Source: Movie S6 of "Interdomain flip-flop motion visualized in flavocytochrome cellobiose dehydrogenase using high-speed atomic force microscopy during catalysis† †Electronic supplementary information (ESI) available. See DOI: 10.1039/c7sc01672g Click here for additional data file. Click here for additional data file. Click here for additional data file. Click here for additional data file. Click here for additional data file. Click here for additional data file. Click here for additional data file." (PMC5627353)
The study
The authors image single molecules of deglycosylated cellobiose dehydrogenase from the fungus Phanerochaete chrysosporium (PcCDH). The enzyme has a FAD-containing dehydrogenase (DH) domain and a heme-containing cytochrome (CYT) domain joined by a long flexible linker. Protein lacking its heme is attached to a heme-modified flat gold surface through the heme pocket, so the CYT domain is the anchored part. They ask how the domains behave with and without the substrate cellobiose.

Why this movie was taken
It belongs to a series filmed without cellobiose and at 50, 100, 150 and 200 µM. Here cellobiose has been removed from the observation cell by exchanging the buffer (label "Wash"). No cells or fluorescent markers: purified protein in liquid, single panel, colour shows height (presumably brighter is higher; the colour scale is given elsewhere). Field 300 × 180 nm, axes in nm; 0.3 s per frame, printed clock 0 to 73.5 s, playback 4.52x.

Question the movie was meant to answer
After cellobiose is washed out, how much, if at all, do the individual anchored molecules change shape or move from frame to frame?

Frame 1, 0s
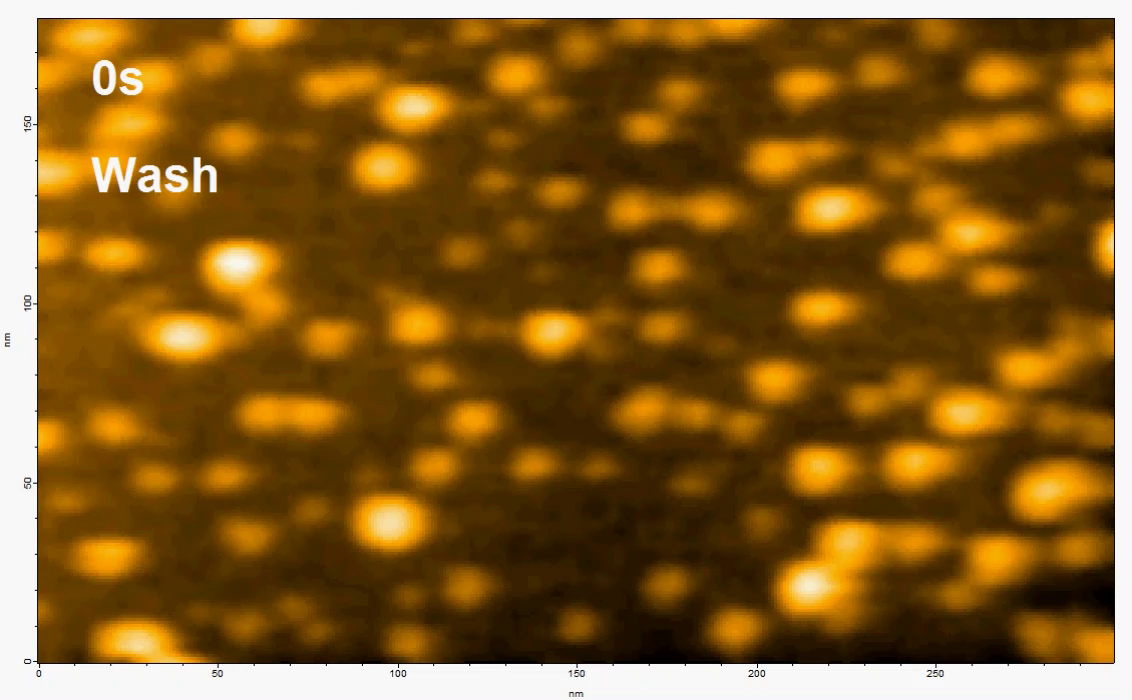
Cellobiose dehydrogenase is a two-domain fungal enzyme. Its DH domain oxidises cellobiose to the lactone, reducing FAD, and can pass those electrons one at a time to the CYT heme, which relays them to acceptors such as lytic polysaccharide monooxygenases. From other work, that transfer requires the flexibly linked domains to dock closely, while CYT must separate from DH to reach a bulky partner. Here CYT should be held by surface-linked heme occupying its empty pocket, leaving DH free to swing on the linker. The wash tests whether motion depends on substrate: without cellobiose, FAD should receive no new electrons, though thermal motion of the linker remains possible.

At the start, many separate particles remain on the gold after the buffer exchange, so the surface is still well populated. They range from low and faint to tall, and most appear roughly 10–25 nm across, wider than the protein itself because the tip broadens them. The height differences could reflect domain arrangement, orientation or small clusters. Some particles touch or lie in pairs; these may be neighbouring molecules or, less certainly, separated domains of one enzyme. A single frame cannot reveal mobility, so these positions and shapes are the reference for judging it.

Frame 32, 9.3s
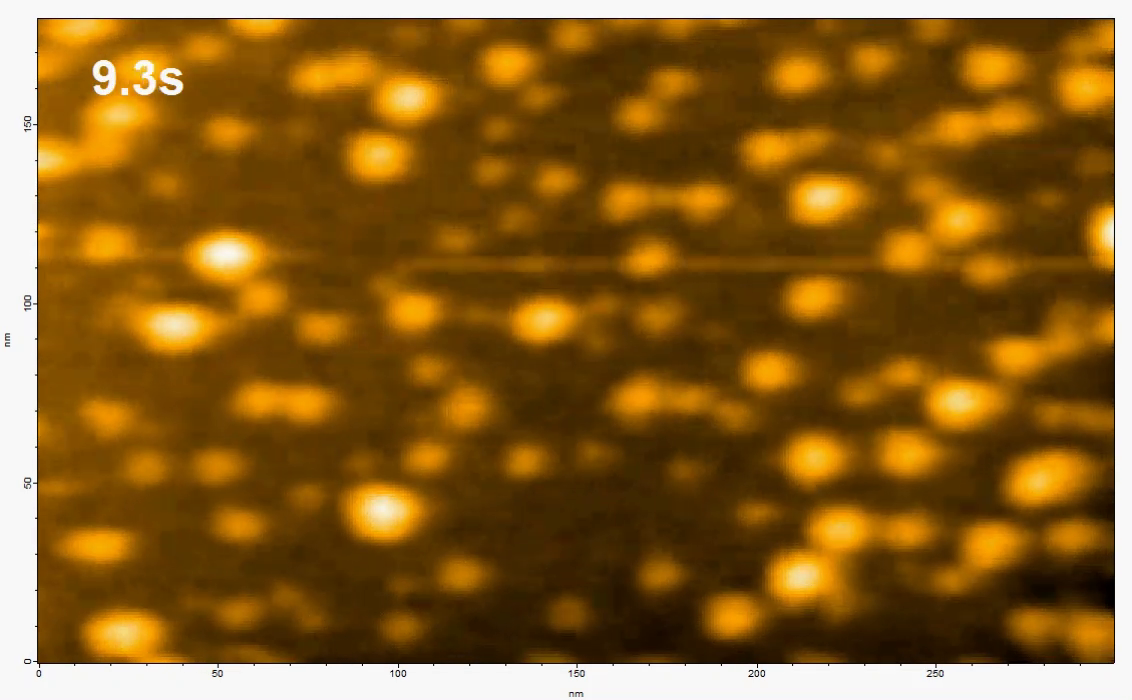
With cellobiose removed, the anchored enzymes stay almost still, showing no clear domain swinging or hopping between sites over these nine seconds. The whole population shifts together by about 3-4 nm, gradually and in one direction, while the spacing between neighbours is preserved. That is sample drift rather than molecular motion, and it also accounts for particles lost or gained at the field edges. CYT therefore appears to hold firmly, consistent with heme-pocket attachment.

Adjacent pairs also keep their separation and orientation, which favours separately anchored neighbours, though a DH domain resting beside its own CYT remains possible. One tall particle loses a slight sideways extension and becomes rounder. This could be a small DH repositioning, but changes this subtle are within what tip tracking can produce.

The stillness fits a DH domain that is no longer being reduced by substrate and probably rests in a stable arrangement. Linker fluctuations faster than the 0.3 s frame would be missed, and this interval alone cannot show that cellobiose drives motion.

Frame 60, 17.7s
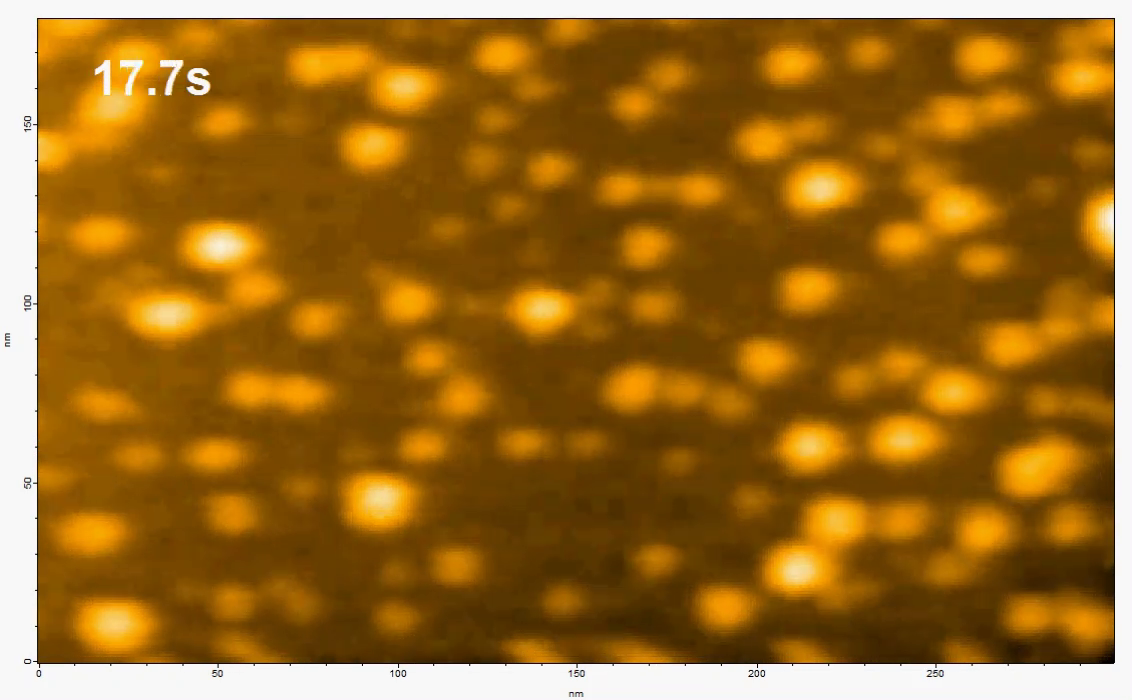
Without cellobiose, the enzyme population remains essentially static for another eight seconds, but one molecule changes by itself. Individual molecules and close pairs can be followed throughout in the same arrangement, with no clear hopping, detachment or back-and-forth domain swinging. The field again slides together by roughly 3 nm, so the CYT anchors appear to hold.

The exception is a tall molecule on the right, which between 14.4 and 14.7 s, in a single scan, loses about a third of its displayed height above the gold and does not regain it. Its neighbours dip by only about a tenth or less and recover, and it does not move sideways. Its DH domain may have dropped closer to the surface, or some loosely held material may have left it; a purely shared tip change fits less well. From about 16.2 s most tall molecules then read lower together, which is better explained by tip contact. The tall molecule beside the first one escapes that shared fall and looks relatively taller and broader by the end, too recently to count as a domain opening.

One settling step is not swinging. Probably, with FAD receiving no electrons, DH rests in a stable position in most molecules; motion faster than the frame interval would still be averaged out or missed.

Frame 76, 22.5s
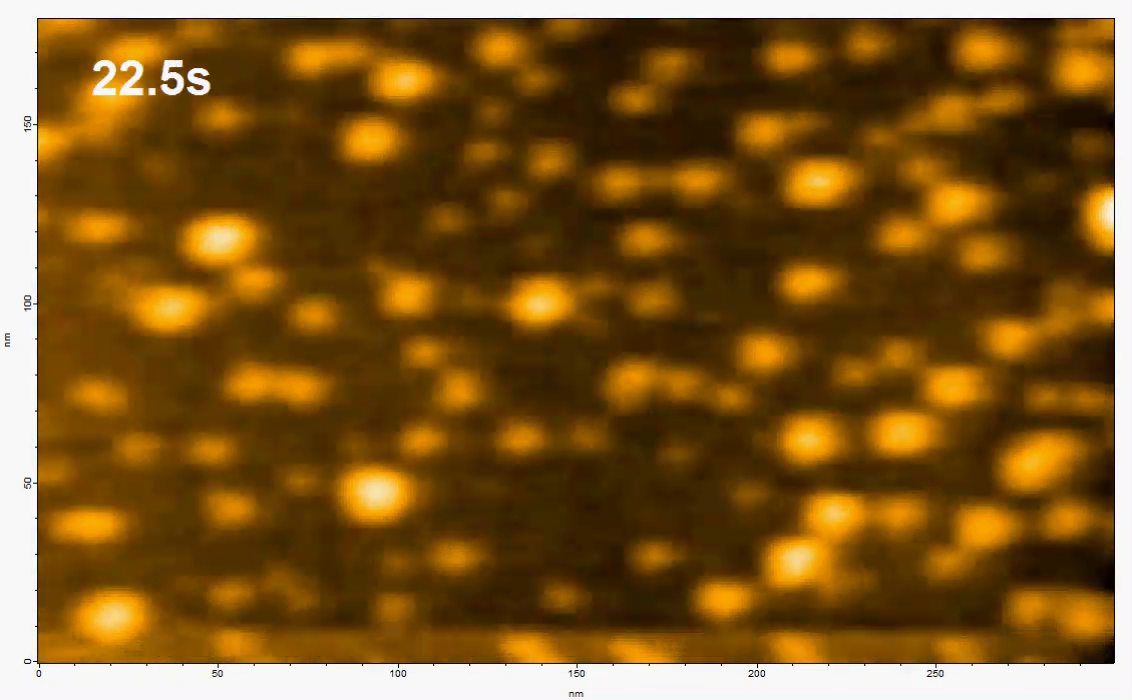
The enzymes remain at rest without cellobiose, and nearly five more seconds bring no clear DH swinging, site-hopping or detachment. The population drifts together by only about 2 nm, and even closely spaced molecules keep their geometry: a row of three near the centre and a touching tall pair to its right hold the same spacing and orientation throughout. Most tall molecules vary slightly in height from scan to scan, and these changes reverse. Two neighbours on the right are different. The one that dropped at 14.7 s stays low, and the one beside it goes on gaining, so that it now reads as the taller of the two. Slow rearrangement of DH in each is possible, but neither moves sideways, and a slightly altered tip could weight the two shapes differently.

The gold between molecules abruptly reads lower in the latest scan, except in a strip at one edge. This is a shift in height baseline, so the lower or slimmer look of many enzymes there is not a collective conformational change.

Faint, low molecules also persist in place, so weak height does not mean loose attachment. The CYT anchors probably hold across the population; faster fluctuations remain unresolved.

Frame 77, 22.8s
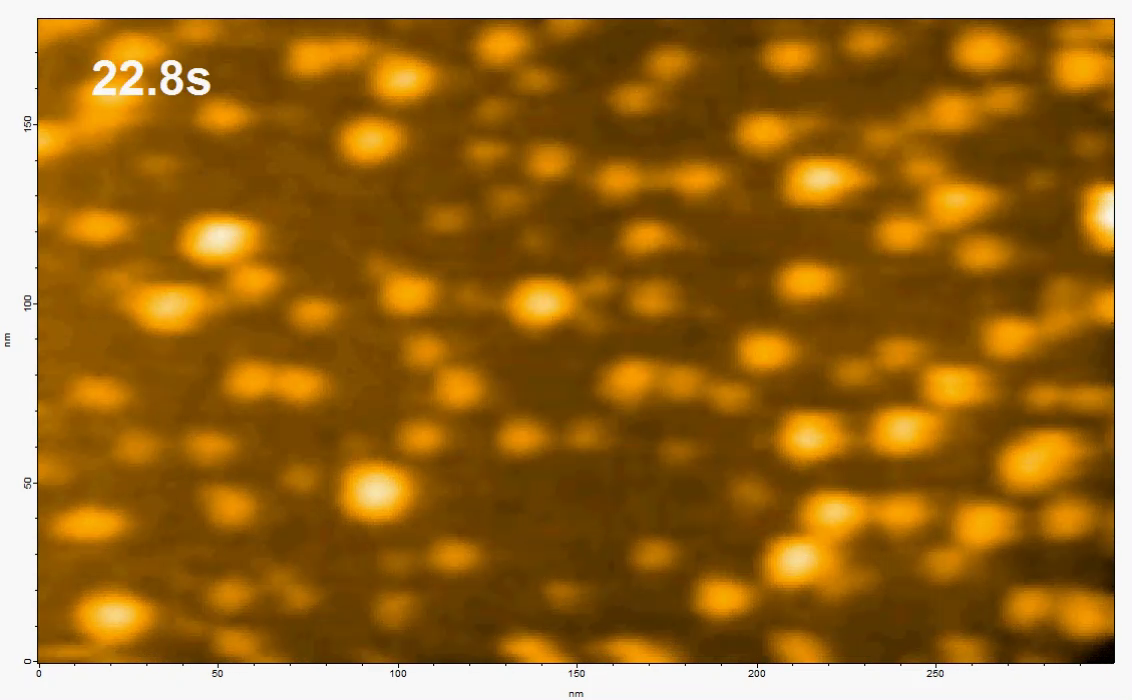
The enzymes do not visibly change over this single 0.3 s scan. Without cellobiose, every molecule that can be followed stays at its site, and the touching tall pair, its lower neighbour and the faint molecules nearby keep their spacing and orientation to within about a nanometre.

Many molecules read taller and broader again, but the bare gold between them rises with them. The height baseline has therefore recovered, which supports the earlier view that the collective dip was not a conformational change. A DH domain lifting or extending would raise one molecule relative to the gold and its neighbours, and none clearly does so here.

The anchored CYT domains thus appear to hold through the disturbance, with DH probably keeping the same average position. One frame-to-frame step adds only a little to the case for rest after the wash, and linker motion faster than the scan would still go unseen.

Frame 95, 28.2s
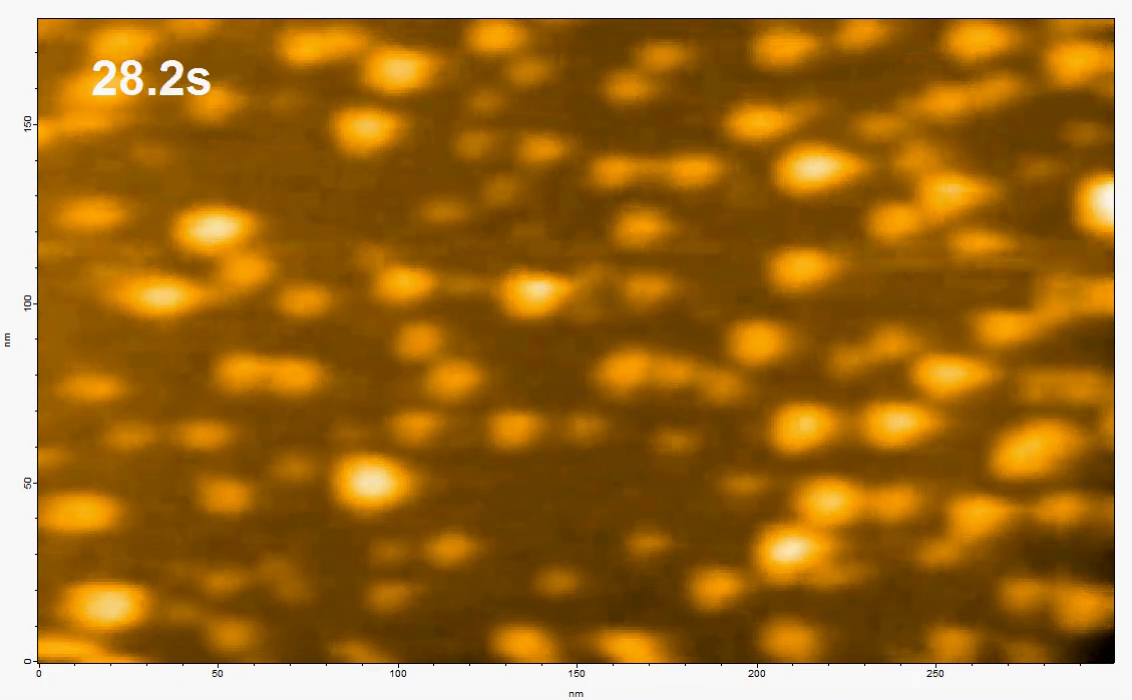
The enzymes stay at rest without cellobiose. Over these five seconds no followed molecule clearly hops, detaches or swings a domain out and back. The population slides together by about 3 nm, slightly faster than before but still steadily, and the row of three near the centre and the touching tall pair keep their arrangement to within a nanometre or two. Even the faint, low molecules travel with the rest, so their CYT anchors probably hold too.

The right-hand molecule that dropped at 14.7 s regains part of its height relative to its neighbours at about 24-25 s, without leaving its site. Partial recovery fits a DH domain that can lift again better than material lost for good, but a change in tip contact remains possible.

Many molecules gradually become flatter and more drawn out, several with a tail on the same side. DH domains swinging on independent linkers should point in different directions, so this shared elongation along the scan lines is better explained by imperfect tip tracking than by domain opening.

DH therefore probably keeps its average position in most molecules with FAD unsupplied by substrate, but small or sub-frame linker motions could still be hidden.

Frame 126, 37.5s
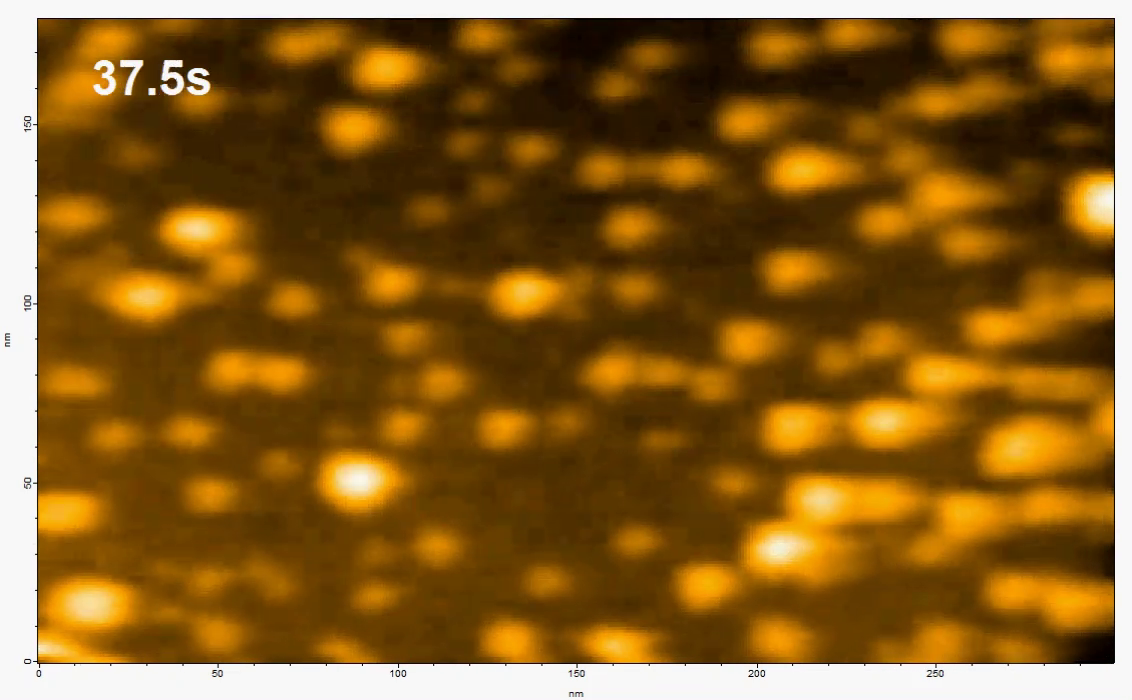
The anchored enzymes remain at rest for another nine seconds without cellobiose, with no clear hopping, detachment or sustained back-and-forth domain swinging. The population drifts together by about 3 nm, more slowly than in the previous interval. The row of three, the touching tall pair and even faint molecules keep their arrangement, so CYT attachment still appears to hold.

From about 35 s, many molecules in the lower right grow broader and trail to the same side, and by the latest scan some neighbours appear to merge. The change is shared, while the gold reads lower along the upper part of the field, so a change in tip tracking and height baseline explains it better than many DH domains opening in one direction.

A small molecule left of centre and its neighbour look lower, but too slightly to establish DH settling. DH probably keeps its average position with no substrate to reduce FAD; faster linker motion remains unseen.

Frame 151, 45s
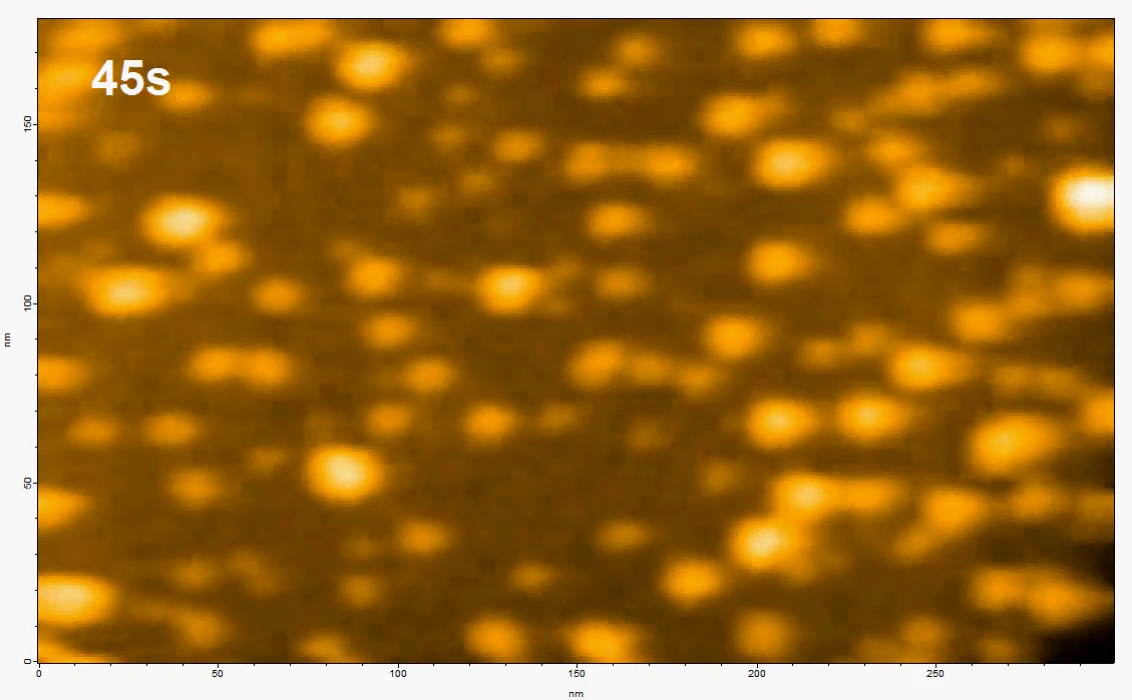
The anchored enzymes again stay at rest without cellobiose. None that can be followed clearly hops, detaches or swings a domain out and back over these 7.5 seconds. The population drifts together by about 4-5 nm, while the central row of three and the touching tall pair keep their geometry, so the CYT anchors still appear to hold.

Molecules in the lower right regain compact outlines. Their shared tails persist until about 41 s, then shorten together, and merged neighbours separate again at their old sites. Independent DH domains would not be expected to retract in unison along the scan direction, so this recovery strengthens the tip-tracking explanation. The gold in the upper field also returns to its earlier level, with no matching rearrangement of the molecules there.

DH probably keeps the same average position relative to CYT while substrate is absent. Small shifts in domain angle, or linker motion faster than a scan, could still be hidden.

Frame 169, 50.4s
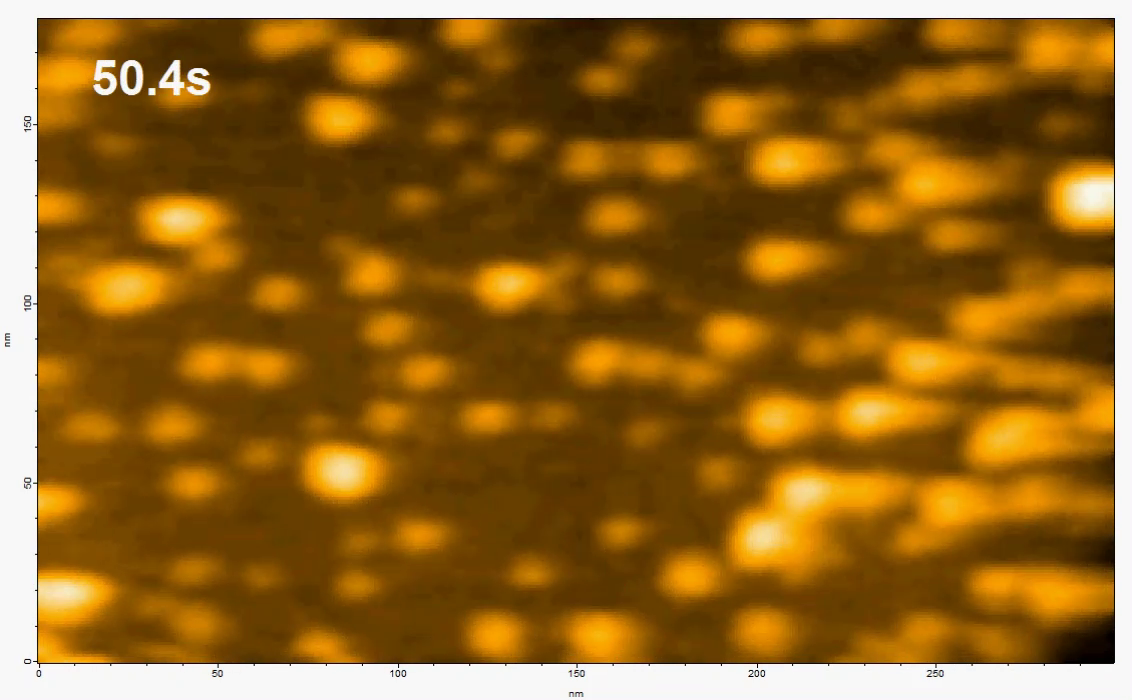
The anchored enzymes keep their sites and spacing without cellobiose, and none clearly hops, detaches or swings a domain out and back. The population's shared drift has almost stopped, at about 1 nm over five seconds, yet the central row of three and the touching tall pair look just as stable as before, so the CYT anchors still appear to hold.

The lower molecule of that pair is the one to watch. It grows taller from about 46.8 s, peaks near 48.6 s and then drops back, without moving sideways. A brief lift of its DH domain is possible, but its partner also reads somewhat taller at the peak, so a change in tip contact is at least as likely.

Molecules on the right trail to the same side again from about 48 s, while those on the left stay compact. This repeat of a reversible, shared distortion again points to tip tracking, not to DH domains opening together. DH probably keeps its average position.

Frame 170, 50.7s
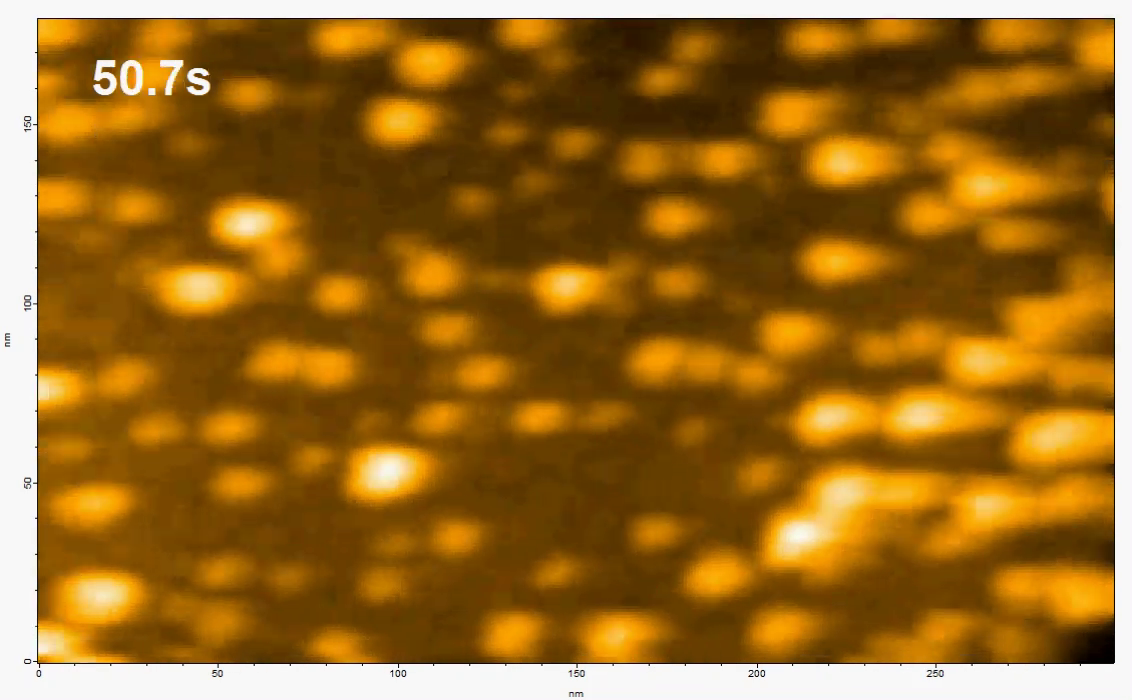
The enzymes do not move individually here. The anchored population is carried sideways together by up to about 20 nm within one scan, far more than the earlier drift. The displacement grades from about 4 nm in the lowest rows to 15-20 nm from mid-field upward, with almost no movement across the rows. That smooth gradient fits the sample or scan area slipping while the image was being built line by line; CYT anchors releasing would scatter molecules independently.

The touching tall pair and the row of three near the centre travel with their neighbours and keep their order, with only slight distortion, so attachment still appears to hold. The tall molecule leaving at the right and those appearing at the left are explained by the slip, not by detachment or binding.

The lower molecule of the pair reads taller again, but so do several other tall molecules at similar levels, favouring changed tip contact over its DH domain lifting. DH probably keeps its average position without substrate, though distortion in this scan could hide small domain shifts.

